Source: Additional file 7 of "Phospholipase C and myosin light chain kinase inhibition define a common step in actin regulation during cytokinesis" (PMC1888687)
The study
The authors add chemical inhibitors to living crane-fly and Drosophila spermatocytes during meiotic division and follow cytokinesis, asking whether phospholipase C (PLC) and myosin light chain kinase take part in it.

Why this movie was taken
The PLC inhibitor U73122 carries a chemical group resembling N-ethylmaleimide (NEM), a non-specific agent that alkylates cysteines, so NEM was tested alone for comparison. One spermatocyte from a fourth-instar crane fly (Nephrotoma suturalis), held in a fibrin clot and perfused with Insect Ringer's buffer, is filmed by phase contrast with a 100x oil objective. There is no fluorescent marker; grey levels are phase contrast only. Single panel. The printed clock (h:min:s) runs from 14:55:37 to 15:06:02, about 2 s per frame on average. NEM is added at 15:02:00. The movie caption gives 1 mM, but the legend of the matching figure gives 50 µM, so the dose is uncertain. No scale bar is visible in the first and last frames.

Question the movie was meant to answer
How do the cell's shape and the course of cytokinesis compare before and after NEM is added?

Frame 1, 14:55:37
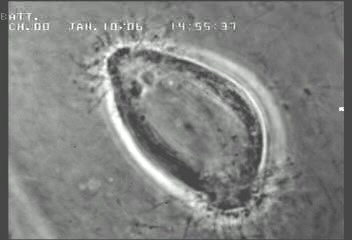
This is a primary spermatocyte, probably in anaphase I and not yet cleaving: the cell is still one smooth, elongated body with no indentation around its middle. A pale spindle region fills its centre, and a dark mantle, most likely mitochondria, runs along both flanks. The dense bodies near the narrower end are probably autosomes close to one pole. The small dark body near mid-spindle could be a sex univalent, since crane-fly sex chromosomes are known to lag at the equator until the autosomes have moved poleward. The other chromosome set is not clear in this focal plane, so the stage is provisional. Fine projections bristle from both ends, perhaps cell processes or attached fibrin.

Normally, the spindle directs an actin–myosin II ring to assemble beneath the equatorial membrane, and its contraction draws in the furrow. PLC cleaves PIP2, producing IP3 that can release calcium; calcium–calmodulin activates myosin light chain kinase, which phosphorylates myosin.

NEM tests whether simple cysteine alkylation could account for what U73122 does. It can hit many proteins, including myosin and tubulin, so its effect need not resemble loss of PLC. The drug is more than six minutes away, so this cell serves as its own untreated baseline.

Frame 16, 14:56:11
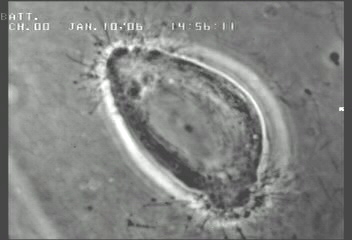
The spermatocyte has not begun to cleave: over these 34 s both flanks stay convex across the equator, with no furrow. The dense bodies near the narrower end keep their positions, as does the small mid-spindle body. This body now looks darker and more sharply defined, but the fine projections have sharpened too, so a small focus shift is more likely than condensation. Its fixed place at the equator fits a lagging sex univalent, without proving it.

The only hint of a shape change is at the blunter end, where the outline now dips slightly inward on both sides just before the tip. It lies near the pole rather than over mid-spindle, so it is not a cleavage furrow. It could be mild cortical remodelling around the attached projections, or simply a different focal plane.

If a contractile ring is assembling beneath the equatorial membrane, it is not yet visibly deforming the cell.

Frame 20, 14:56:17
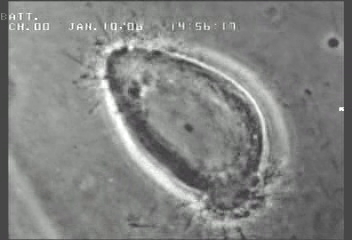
The spermatocyte has still not begun to cleave: its flanks stay convex across the equator, and six seconds is too short to expect much contractile-ring progress. The apparent rearrangements during this interval come from focusing through the cell's depth, since the current view is almost the same as the one at 14:56:11.

That change of depth does help with staging. Briefly, two dense round bodies come into view at the inner edge of the blunter polar region, opposite those near the narrower end. They are probably the autosome set that was missing before, which strengthens the case for anaphase I with both sets already well separated. The small body stays at mid-spindle, as expected for a lagging sex univalent. A second faint body beside it appears at another depth; it could be the partner univalent, but it is too indistinct to be sure.

The dips near the blunter pole change with depth, so they are weak evidence for cortical remodelling.

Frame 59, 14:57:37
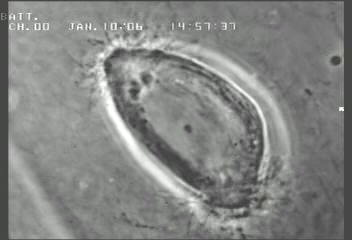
The spermatocyte may be starting the cortical change that precedes cleavage. Over these 80 s the flank beside the thicker pale border loses its smooth curve: it straightens across the level of the mid-spindle body and then turns at a blunt corner toward the blunter pole. The opposite flank is straighter too, though less clearly. The change builds up over successive views and persists, so a brief focus shift is a poor explanation, although some slow drift in depth could contribute. Neither side is indented, so this is not yet a furrow.

Flattening at the equator is what early actomyosin tension there would probably produce, but a slight rounding or turning of the cell could look similar.

The visible autosomes keep their distance from the narrower pole; a second one stands out more clearly, probably from focus. The mid-spindle body also stays put. Poleward autosome movement therefore seems largely finished, consistent with late anaphase. All this precedes NEM.

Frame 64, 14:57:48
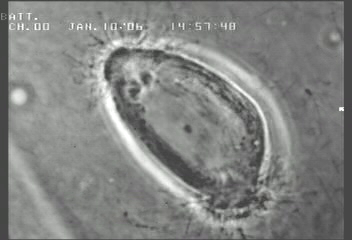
The spermatocyte holds its pre-furrow shape: over these 11 s the flattened flank and its blunt corner neither deepen nor relax, and neither side is indented at the equator. The persistence suggests a stable change in cell shape, but it does not show that a contractile ring is pulling, since a turned or rounded cell could also hold this outline. If equatorial tension is building, it has not yet outweighed the cortex's resistance.

The autosomes near the narrower pole do not move measurably, and the small body stays at mid-spindle, in line with late anaphase with a sex univalent still waiting at the equator. A third dense body now shows faintly beside the two clear ones. Fine projections sharpen at the same time, so a small focus change probably revealed it. Three would match the three autosomes that N. suturalis is known to send to each pole. The cell is still untreated.

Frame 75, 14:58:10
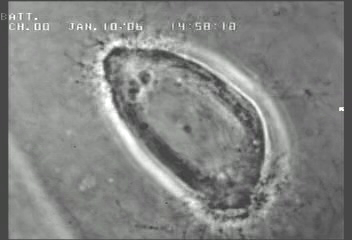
The spermatocyte has not begun to furrow. Over these 22 s its equatorial flanks neither indent nor flatten further, so any contractile ring forming there has still not visibly narrowed the cell. Large refocusing accounts for the brief changes in appearance, as the cell returns to nearly its earlier outline.

At another depth, the flank that looked flattened follows a rounder curve with a weaker corner. The shape is therefore not uniform around the cell, and my earlier suggestion of equatorial tension deserves less weight.

The chromosome evidence is stronger. Dense bodies reappear at the inner edge of the blunter polar region, as expected for the opposite autosome set, while three bodies now separate more clearly near the narrower pole. The presumed sex univalent stays at mid-spindle, consistent with late anaphase before its segregation. A dark body that now stands out in the flanking mantle could be an organelle or inclusion brought into focus; its identity is uncertain. The cell is still untreated.

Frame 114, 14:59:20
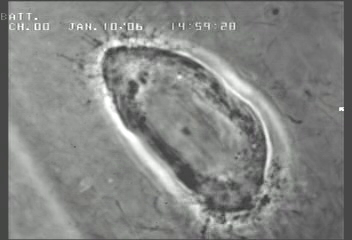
The spermatocyte has begun to cleave. Over nearly 80 s the flank beside the thicker pale border goes from straight to gently concave near the mid-spindle body, and the opposite flank gains a shallower notch. The equator narrows by about 7%, and the first bend builds progressively over the second half of the interval, with the focus steady, so this is real ingression.

Two inward bends facing each other near the equator are what an actin–myosin ring would produce once its tension exceeds cortical resistance, although phase contrast does not show the ring. This restores weight to equatorial tension, which I discounted in the last note.

The autosomes stay near the narrower pole and the presumed univalent remains at mid-spindle, so furrowing is starting before this body has visibly moved poleward. That order is normal here: in other crane-fly spermatocytes the sex chromosomes leave slowly, only after the autosomes reach the poles, and cytokinesis usually starts before they finish (PMC1847834). Faint lengthwise streaks beside it could be spindle fibres or mitochondrial strands. NEM is still more than two minutes away, so this furrow began unaided by the drug.

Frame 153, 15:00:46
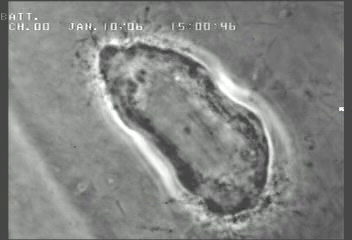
The spermatocyte is now cleaving from both flanks, and its two future daughter halves are becoming distinct. Over this interval the bend beside the thicker pale border deepens progressively, and the shallow notch opposite broadens into a clear concavity. The two face each other across the level of the mid-spindle body, as expected for an actin–myosin II ring closing around the spindle equator. The waist narrows by about a tenth, so ingression is still early. The mantle, probably mitochondria, bends inward with the cortex and lies in lengthwise strands alongside the spindle.

The cell is also lengthening slightly. The narrower pole pushes outward steadily and ends in a small dark lobe set off by a dip, and the inner edge of the autosome group moves a little the same way. The spindle may be elongating, as it does during sex-chromosome anaphase in other crane-fly spermatocytes (PMC1847834); cytoplasm squeezed from the waist could also push out the pole, and the lobe could be a bleb.

The presumed univalent remains at the equator, so the furrow is advancing without its visible poleward movement. This is steady, untreated ingression, the baseline for NEM in just over a minute.

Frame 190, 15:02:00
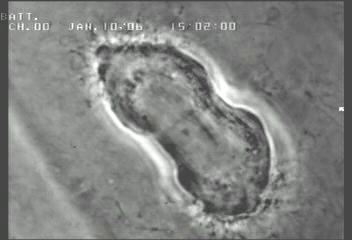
The spermatocyte's furrow has kept closing from both flanks, and the two daughter halves now bulge distinctly on either side of the waist. The waist narrows by about a ninth in 74 s, at an even pace. This is gradual ingression, as expected for an actin–myosin II ring that keeps shortening. The narrower pole continues to push outward, so the cell is still lengthening as it cleaves.

The dark mantle, probably mitochondria, parts at the furrow on the flank opposite the thicker pale border. A thinning early in the interval widens into a pale gap with mantle on both sides. Cortical contraction or flow is probably pushing these organelles aside. On the other flank, the strands bend inward but remain continuous.

The autosomes stay near the narrower pole and the presumed univalent stays near the equator, next to a persistent lengthwise streak that could be a spindle fibre or a strand of mitochondria. NEM is added only now, so this ingression is baseline: the drug meets a furrow that is already well established, and the test becomes whether it keeps closing.

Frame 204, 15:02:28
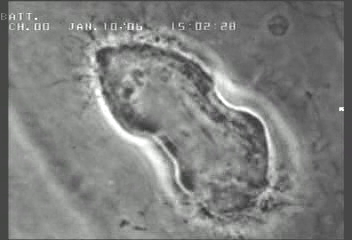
The spermatocyte keeps its furrow through the first 28 s after NEM is added, perhaps closing a little further at first. When views at similar depth are matched, the waist is about 2–3% narrower 18 s after addition, mainly because the flank opposite the thicker pale border bends in more. That is what the pre-drug pace would give, so the ring was probably still shortening while the drug arrived. Large focus changes, probably made around the perfusion, are of similar size, so this is tentative. Over the last few seconds the waist neither closes nor relaxes measurably, which is too short to separate continued ingression from a stall.

The cell shows no immediate collapse, swelling or widespread blebbing, so its cortex still holds the constriction. NEM may not have fully reached the cell, and alkylating enough myosin or other targets probably takes longer.

The mantle gap at the furrow persists in the current plane, supporting real organelle displacement. The presumed univalent is no longer distinct, but the depth has changed, so this is not evidence that it has segregated.

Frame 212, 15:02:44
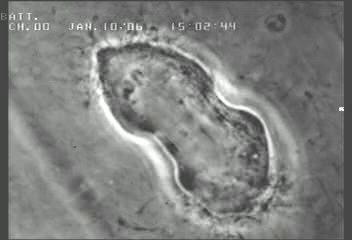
The spermatocyte holds its furrow without measurable closing or relaxing 44 s after NEM is added. Over these 16 s both indentations keep their depth and position, so the cortex still bears the constriction. At the pre-drug pace the waist would narrow by only a few percent in this time, so a slowing ring and a normal one would look alike. The match with the end of the previous interval makes a stall worth watching for, but does not establish one.

A small focus change brings a compact body back into view near mid-spindle, beside the persistent streak. It is probably the univalent lost from view in the last note, still close to the equator. The autosomes near the narrower pole have not moved. With the univalent also in place, the spindle region shows no gross disturbance, although unlabelled microtubules cannot be judged directly. The blunter pole's edge and nearby mantle clumps sharpen with the same refocusing, so they do not show a cortical or mitochondrial response to NEM.

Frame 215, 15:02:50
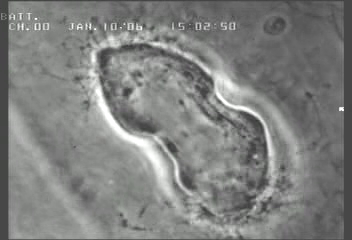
The spermatocyte still holds its furrow 50 s after NEM is added, with no measurable closing or relaxation. The recording briefly loses focus, but when the cell returns both indentations have the same depth and position. The cortex therefore still bears the constriction, though six seconds is too short to tell a stalled actin–myosin ring from one shortening at its earlier slow pace.

A slightly different depth shows the mantle, probably mitochondria, more clearly as long parallel strands running unbroken through the furrow beside the thicker pale border. On the opposite flank it stays parted at the furrow. Organelle clearance is thus uneven around the waist, as it was before the drug. The smaller-looking clump toward the blunter pole probably reflects depth.

A compact body, possibly the univalent, remains near the equator, and the autosomes near the narrower pole hold their places. The mid-spindle streak is fainter, but the focus change prevents reading that as microtubule loss caused by NEM.

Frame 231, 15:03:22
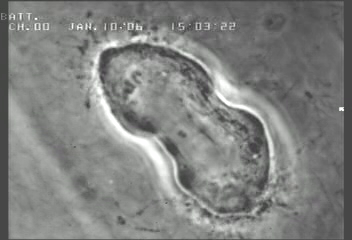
The spermatocyte's furrow appears to be stalling, though it is not reopening. 82 s after NEM was added, both indentations still face each other across a waist that has not narrowed measurably during this interval. Before the drug, the waist lost about a ninth of its width in a comparable time, so the lack of clear closing now carries more weight. NEM may have reached myosin II or another cysteine-bearing part of the ring, leaving the cortex able to hold tension but not shorten; the movie cannot identify the target.

The narrower pole also changes course. Having pushed outward while the furrow was closing, it now draws back slightly toward the equator and its tip smooths. Lost polar extension would be expected if equatorial squeezing or spindle elongation has stopped, but rounding of a weakened cortex is equally possible.

The mid-spindle streak returns clearly, so its earlier fading was only focus. Beside it, a small paired-looking body sharpens near the equator, possibly the univalent or both sex univalents. The autosomes stay near the narrower pole. The mantle strands by the furrow look more granular, and rounded dark bodies appear toward the blunter pole, but changing depth makes mitochondrial fragmentation unproven.

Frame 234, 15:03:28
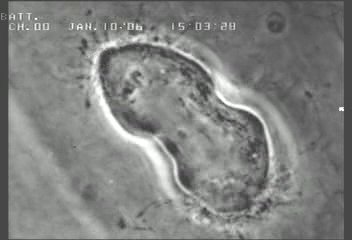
The spermatocyte still holds its furrow 88 s after NEM is added, neither closing nor reopening. The cell is lost from focus and recovered at a slightly different depth, yet both indentations return with the same position and waist width. That fits the suspected stall, with a cortex still able to bear the constriction, but six seconds adds little new evidence against very slow shortening of the actin–myosin ring.

The depth change bears on two earlier uncertainties. The most distinct rounded body in the mantle toward the blunter pole now breaks up into a granular cluster, so its appearance in the last note probably reflected focal plane rather than mitochondrial rounding caused by NEM. The mid-spindle streak fades again while the autosomes near the narrower pole darken and sharpen in place, so neither change indicates microtubule loss or chromosome condensation. The presumed univalent is blurrier but stays near the equator, with no sign of segregation.

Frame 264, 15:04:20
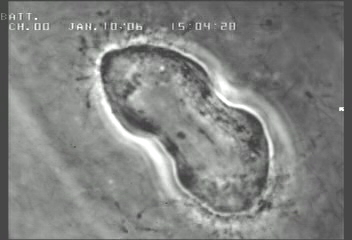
The spermatocyte's furrow is now much more convincingly stalled, and it has not reopened. More than two minutes after NEM was added, the waist has nearly the same width, although the pre-drug pace should by now have narrowed it by roughly a fifth. An intact but non-shortening cortex would behave this way, perhaps because NEM has alkylated myosin II or another part of the ring. A spontaneous pause remains possible in a single cell.

The cell is not static, however. Its narrower pole keeps drawing back toward the equator and becomes smoothly rounded, so the cell shortens slightly while its waist stays fixed. The mantle beside the thicker pale border also thins directly under the notch, in steady focus, so organelle clearing there appears to continue although the furrow has stopped.

The autosomes stay near the narrower pole and the lengthwise streak remains visible, so the spindle region is not visibly collapsing. The presumed univalent becomes a single dark, compact body, which weakens my earlier suggestion of a pair. It stays near the equator, but it was stationary before NEM too, so its immobility cannot be blamed on the drug.

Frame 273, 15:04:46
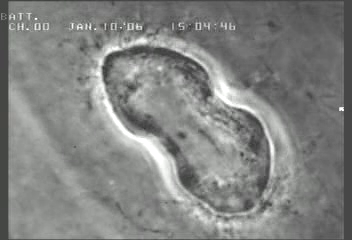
The spermatocyte still holds its furrow more than two and a half minutes after NEM was added, with no measurable closing and no reopening over these roughly 20 s. The cell is refocused through much of its depth, and the waist stays indented on both sides throughout, so the constriction persists through the cell's thickness rather than in one plane. The notch beside the thicker pale border now looks slightly sharper, but that is within the focus variation. The stall therefore continues, with a cortex that still resists but no longer visibly shortens.

Refocusing brings dense bodies into view near each pole at different depths, probably members of the two autosome sets, so they remain well separated. The presumed univalent and the lengthwise streak return near the equator, arguing against gross spindle collapse. The mantle still looks thin just inside the sharper notch, consistent with the clearing seen there in the last note, although this change of depth adds little to it.

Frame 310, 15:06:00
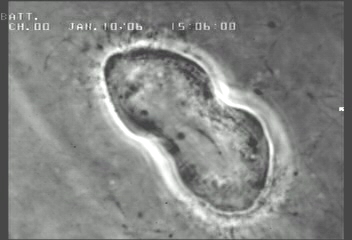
Four minutes after NEM was added, the spermatocyte has still not resumed closing its furrow, and it has not begun to reopen. The waist keeps the same width, within a few percent, through the whole interval. On the flank opposite the thicker pale border the indentation looks slightly shallower, but mainly because the daughter halves beside it draw in a little, not because the waist widens.

The poles show the same trend. The narrower pole keeps drawing back toward the equator, the blunter one retreats slightly, and the autosomes near the narrower pole move back a little with it. The cell is therefore shortening around a fixed waist. Loss of outward push from a stalled ring or spindle, or overall cortical rounding, would fit; a slow focus drift may add to it.

The mantle beside the thicker border is now clearly pale just under the notch, with thin strands passing deeper inside. The presumed univalent stays at the equator, and the nearby streak, perhaps a spindle fibre or mitochondrial strand, looks more curved, through bending or depth. A compact body just inside the mantle also sharpens without clearly moving; it could be an organelle or a chromosome.

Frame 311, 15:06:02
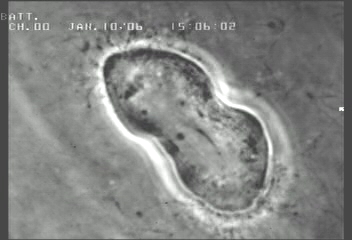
The spermatocyte ends the recording with its furrow stalled, about four minutes after NEM was added. Two seconds is too short for measurable contraction or relaxation, and the waist keeps its width through a small focus change, with both indentations still present.

The same refocusing sharpens the dense cluster near one pole, probably autosomes, and small bodies and a short rod between the presumed univalent and the mantle, whose identity is uncertain. The univalent and the curved streak stay in place, so the spindle region has not grossly collapsed.

Overall, untreated ingression was steady and the cell lengthened as it cleaved. Within about half a minute of NEM the waist stopped narrowing, and the cell then slowly lost the length it had gained, its narrower pole drawing back, while the furrow did not reopen. A ring that can hold but not shorten would do this, which fits alkylation of myosin II or another ring component, but one cell cannot identify the target or exclude a spontaneous arrest.

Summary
After the chromosomes separate, the spindle marks where an actin–myosin II ring assembles under the equatorial membrane, and the ring's shortening draws in the furrow. This spermatocyte began smooth and uncleaved at 14:55:37, probably in late anaphase I: autosome sets lay near both poles, while a small body, probably a sex univalent, stayed at mid-spindle. The flanks straightened around 14:57:37 and were indented by 14:59:20. Untreated ingression then proceeded evenly from both sides until 15:02:00, narrowing the waist by about a ninth in the last 74 s and by about a quarter since 14:58:10. Meanwhile the cell lengthened by about 7%, its narrower pole pushing outward. The mantle, probably mitochondria, parted at the furrow on one flank. After NEM was added at 15:02:00, the waist narrowed by at most a few percent in the first half minute and then kept its width to 15:06:02. The cell lost the length it had gained, as its poles, mainly the narrower one, drew back and smoothed. It neither collapsed nor reopened its furrow. The ring itself was never visible.

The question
The movie answers this partly. Before NEM, the cell changed from an unindented oval (14:55:37, 14:57:48) to two daughter halves joined by a broad waist (14:59:20 to 15:02:00). Afterwards, 15:02:28, 15:03:28 and 15:06:02 show almost the same waist: about three and a half minutes without measurable closing, where the earlier pace would have narrowed it by roughly a third. NEM was therefore followed by a stall without regression, and by slight shortening of the cell. The paper's untreated crane-fly movie shows a furrow that closes almost completely within about six to seven minutes, so a long pause is not inevitable. In its U73122 movie the furrow narrows for several minutes and then reopens, which this cell does not do while watched; its NEM-treated Drosophila spermatocytes also stay partly cleaved, but bleb heavily. Cause remains open: this is one cell, without a mock perfusion in this movie, with an uncertain dose and repeated refocusing. The furrow's later fate, the molecular target and reversibility are not shown.

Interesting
1. The cell lengthens while its furrow closes and shortens after NEM while its waist stays fixed; the near autosomes follow the narrower pole slightly in both directions. The ring's squeeze, or spindle elongation, may hold the poles out. I am fairly sure of the shape change, since it is smooth across refocusing, but not of its cause. Labelled spindle poles and cortex, with NEM and a myosin inhibitor compared, would separate these.

2. The mantle parts first at the furrow on one flank, beginning before NEM; on the other it stays continuous until after NEM, when it thins under the notch although closing has stopped. Cortical flow or ring tension may be uneven around the waist. The first gap is secure in this plane, the second less so, and the cause is a guess. Three-dimensional imaging of mitochondria with labelled myosin would test it.

3. The presumed sex univalent keeps its position along the spindle, to within about 1% of the cell's length, from before furrowing to the end. In other crane-fly spermatocytes sex chromosomes move at only about 0.3 µm/min, after the autosomes arrive, and cytokinesis usually starts before they finish (PMC1847834), so its delay before NEM is normal; whether NEM then blocks it is unknown. I am fairly sure of its position, less of its identity. Labelled chromosomes in untreated and NEM-treated cells, followed for longer, would test this.

